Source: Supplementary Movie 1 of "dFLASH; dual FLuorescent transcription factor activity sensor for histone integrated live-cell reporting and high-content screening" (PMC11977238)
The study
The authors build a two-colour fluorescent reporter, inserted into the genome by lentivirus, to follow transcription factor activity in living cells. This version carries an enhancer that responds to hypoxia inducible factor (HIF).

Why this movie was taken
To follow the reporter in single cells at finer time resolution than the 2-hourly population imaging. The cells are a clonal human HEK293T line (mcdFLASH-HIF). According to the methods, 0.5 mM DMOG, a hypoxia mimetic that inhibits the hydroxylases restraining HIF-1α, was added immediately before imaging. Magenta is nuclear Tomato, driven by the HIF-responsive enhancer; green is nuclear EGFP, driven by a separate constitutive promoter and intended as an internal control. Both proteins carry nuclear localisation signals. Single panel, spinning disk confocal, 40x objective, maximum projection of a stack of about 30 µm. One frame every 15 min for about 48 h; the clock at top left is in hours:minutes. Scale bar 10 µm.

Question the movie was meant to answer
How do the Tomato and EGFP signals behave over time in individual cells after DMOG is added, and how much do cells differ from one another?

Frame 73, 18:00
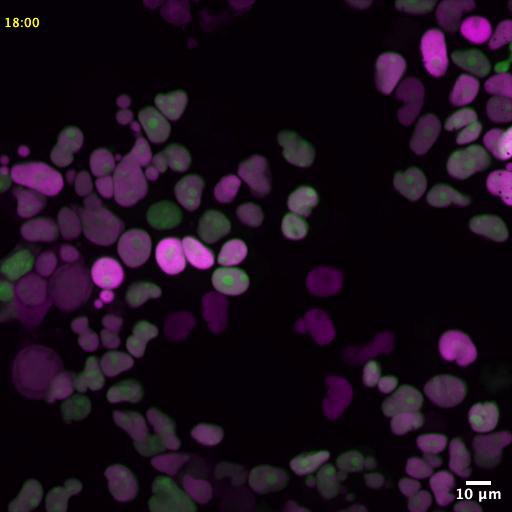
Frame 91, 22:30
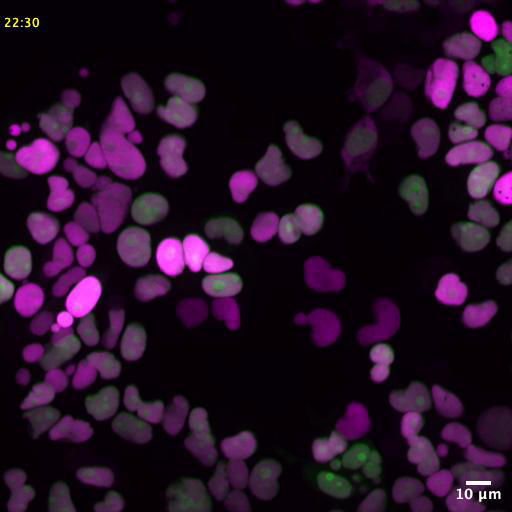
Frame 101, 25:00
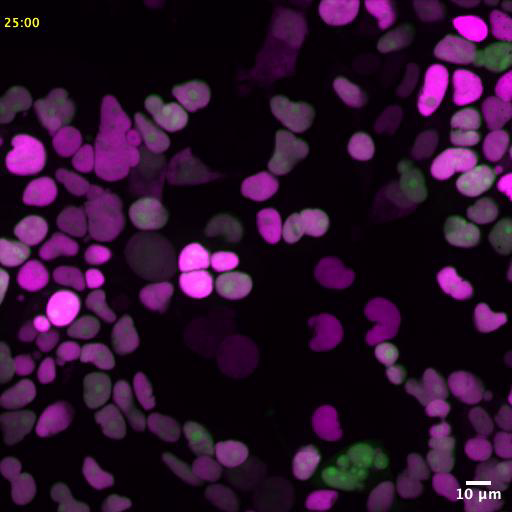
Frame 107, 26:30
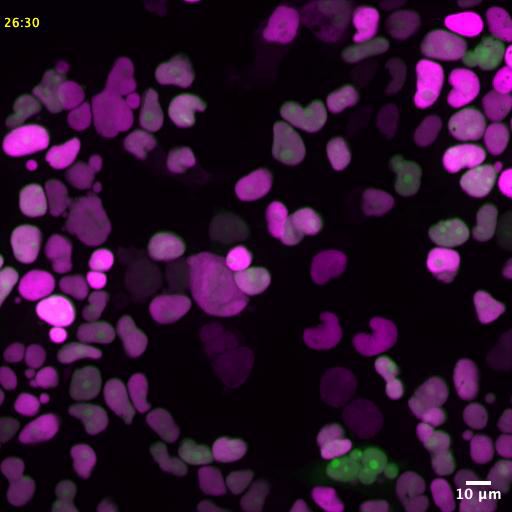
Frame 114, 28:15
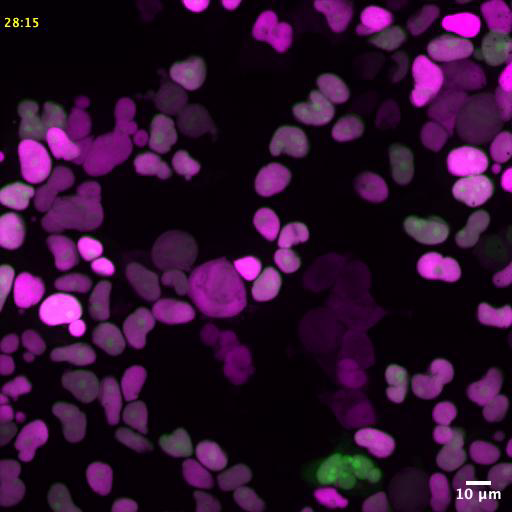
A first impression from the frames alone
One multinucleate cell raises the control reporter while its HIF reporter stays low for more than 30 h. Seen: many unequal nuclear bodies form after an abnormal division. EGFP rises to the strongest in the field while Tomato stays low and nearly flat, the reverse of almost every neighbour in the same medium. The cell survives to the end without clear lysis, so general expression shutdown does not fit. Inference: (a) HIF, ARNT or coactivator function was lost with missegregated chromosomes; (b) the HIF enhancer was selectively silenced; (c) the larger Tomato protein is poorly imported or retained; (d) EGFP turnover slowed, for example through impaired proteolysis, so rising EGFP need not mean rising transcription. Little Tomato is seen in its cytoplasm, which argues against import failure alone.

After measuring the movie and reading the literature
A botched division uncouples one cell's two reporters
After one cell failed to divide properly and ended up with many nuclei, its oxygen-sensing reporter almost stopped rising for about 31 hours while its supposedly constant control reporter more than doubled, but two other cells with abnormal nuclei in the same field did not do this.

One cell in this movie does what the first reader described, but only one, and its cause is untested. Two other cells with abnormal nuclei speak against any rule: a giant multinucleate cell gained Tomato and lost EGFP, and a cell with two attached micronuclei became one of the brightest in Tomato. The score is 1 of 3.

Its parent was responding to DMOG like the rest of the clone: nuclear Tomato climbed from 22.6 to 34.8 in the 2.5 h before mitosis, with EGFP near 41. It rounded up at about 12:15, pulled into two bodies, then appears as one shared cytoplasm with two main nuclei and several micronuclei; failed cytokinesis is inferred. Tomato returned to the nuclei by about 16 h and then nearly stalled, at 32 in frame 81 and 40 in frame 189, while the population median doubled. EGFP was ordinary until about 20.5-21 h, then rose from 44 to 92 by 30 h and stayed high while EGFP elsewhere declined. After frame 121 the cell's green-to-red ratio exceeded 2 in 72 of 72 frames, against 0 of 6,682 other object-frames.

Summed EGFP at least doubled at similar area while summed Tomato was nearly flat, so packing is not the reason. Cytoplasmic Tomato is at background, so import failure is not either. Clipping affects bright neighbours only.

EGFP here carries a PEST element and turns over in about 2 h. Its plateau therefore needs active synthesis, slowed decay, or both. Both reporters share one cassette, so loss of the whole locus is out. A general proteolysis block should stabilise HIF-1a too and fits the Tomato stall poorly (inference). Promoter competition predicts high EGFP in low-Tomato cells; they do not have it. Reduced HIF drive could explain Tomato but not EGFP, so a second change seems needed. HIF-1a, ARNT, reporter RNA and EGFP decay were not measured, and no DMSO movie exists. Movie 2 offers no matched repeat.

The paper shows population averages, flow histograms and low-power fields (Figs. 1-4, Supplementary Fig. 2) and mentions single-cell heterogeneity only generally. Nearest in print, multinucleated cells survive arrested with uneven transcription and protein levels; micronuclear transcription defects and clonal HIF heterogeneity are also known. What is left is the opposite movement of two linked reporters in one post-mitotic cell: a small, single-case addition, and a caution that the internal control can move in an abnormal cell.

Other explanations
1. Ordinary stochastic drop in HIF response, coincident with division (about 0.2). For: clone-level heterogeneity is acknowledged. Against: the parent was inducing just before mitosis; does not explain EGFP.
2. Slowed decay of PEST-tagged EGFP (about 0.2 as main cause; may coexist). For: EGFP is destabilised. Against: HIF-1a is also cleared by the proteasome (established knowledge), so a general block should not lower HIF output; EGFP rose about 4 h after Tomato stalled.
3. Cis change: HIF enhancer or minimal promoter silenced, PGK/CMV still on (about 0.15). For: micronuclear chromosomes can keep transcription defects. Against: must spare the adjacent promoter.
4. Relief of promoter interference (about 0.05). For: authors discuss coupling in early designs. Against: no negative cell-to-cell correlation.
5. Tomato import failure (<0.05). Against: re-entry by frame 66, no cytoplasmic pool.
6. General shutdown or death (<0.05). Against: short-lived EGFP stays high, no lysis by frame 192.
7. Autofluorescence, compaction, bleed-through (<0.05). Against: nuclear and nucleolar pattern like neighbours, similar area, near-flat Tomato. Late area loss (frames 177-192) can contribute to the last rise in both mean intensities.
8. Polyploid gene dosage (<0.05). Against: should raise both; the giant cell loses EGFP.

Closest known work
Nearest, opened by passages: PMC8035210. Tracked multinucleated cells after CENP-E inhibition stay alive and transcriptionally active, arrest without DNA replication, raise p21 and show heterogeneous, compartment-size-dependent transcription and protein levels. Same: post-mitotic multinucleation, survival, no later division seen, altered expression. Differs: heterogeneity is between compartments of a cell; here all bodies move together, and two reporters from one cassette diverge under a HIF stimulus. That divergence, in one cell, is all that is left as new.
PMC10322708 (opened by passages): micronuclear chromosomes keep transcription defects, including an inducible live reporter. Differs: the defect lies on a marked chromosome; here one of two adjacent promoters.
PMC12409416 (opened by passages): intrinsic single-cell heterogeneity of the HIF response in clonal lines. Differs: no mitotic history.
PMC6205844 (abstract only): p38 inhibits HIF-1a and limits aneuploidy tolerance; a lead, not a test.
PMC10014068 (abstract only): centrosome amplification activates HIF-1a, the opposite direction.
PMC11977238 (source): general heterogeneity only.

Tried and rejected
Tomato import failure. Promoter interference as a population rule. Multinucleation or micronucleation as sufficient cause: 2 of 3 cells go the other way. Compaction or bleed-through. Same-type repeat in Movie 2. Small bodies elsewhere after frame 100: 295 object-frames, G/R 99th percentile 0.91, maximum 1.42, so micronuclei as such are not green. A milder green cell persists at upper right and another at left (G/R up to 1.6 and 1.3) but neither reaches the target. Weak measurements: giant-lobe ROIs at frames 50 and 60 fell partly on green neighbours and are not used; the left-cell ROI in a check mixes neighbours, so a check is used by eye; ROIs on a fragmented daughter (Tomato 52 to 86, EGFP 42 to 68, frames 54-76) overlap neighbours and are not counted, and notably both reporters rise there. Tomato mass balance through mitosis failed, since the parent lies near the frame edge. Literature searches on promoter interference, CMV stress activation and EGFP turnover gave no direct precedent.

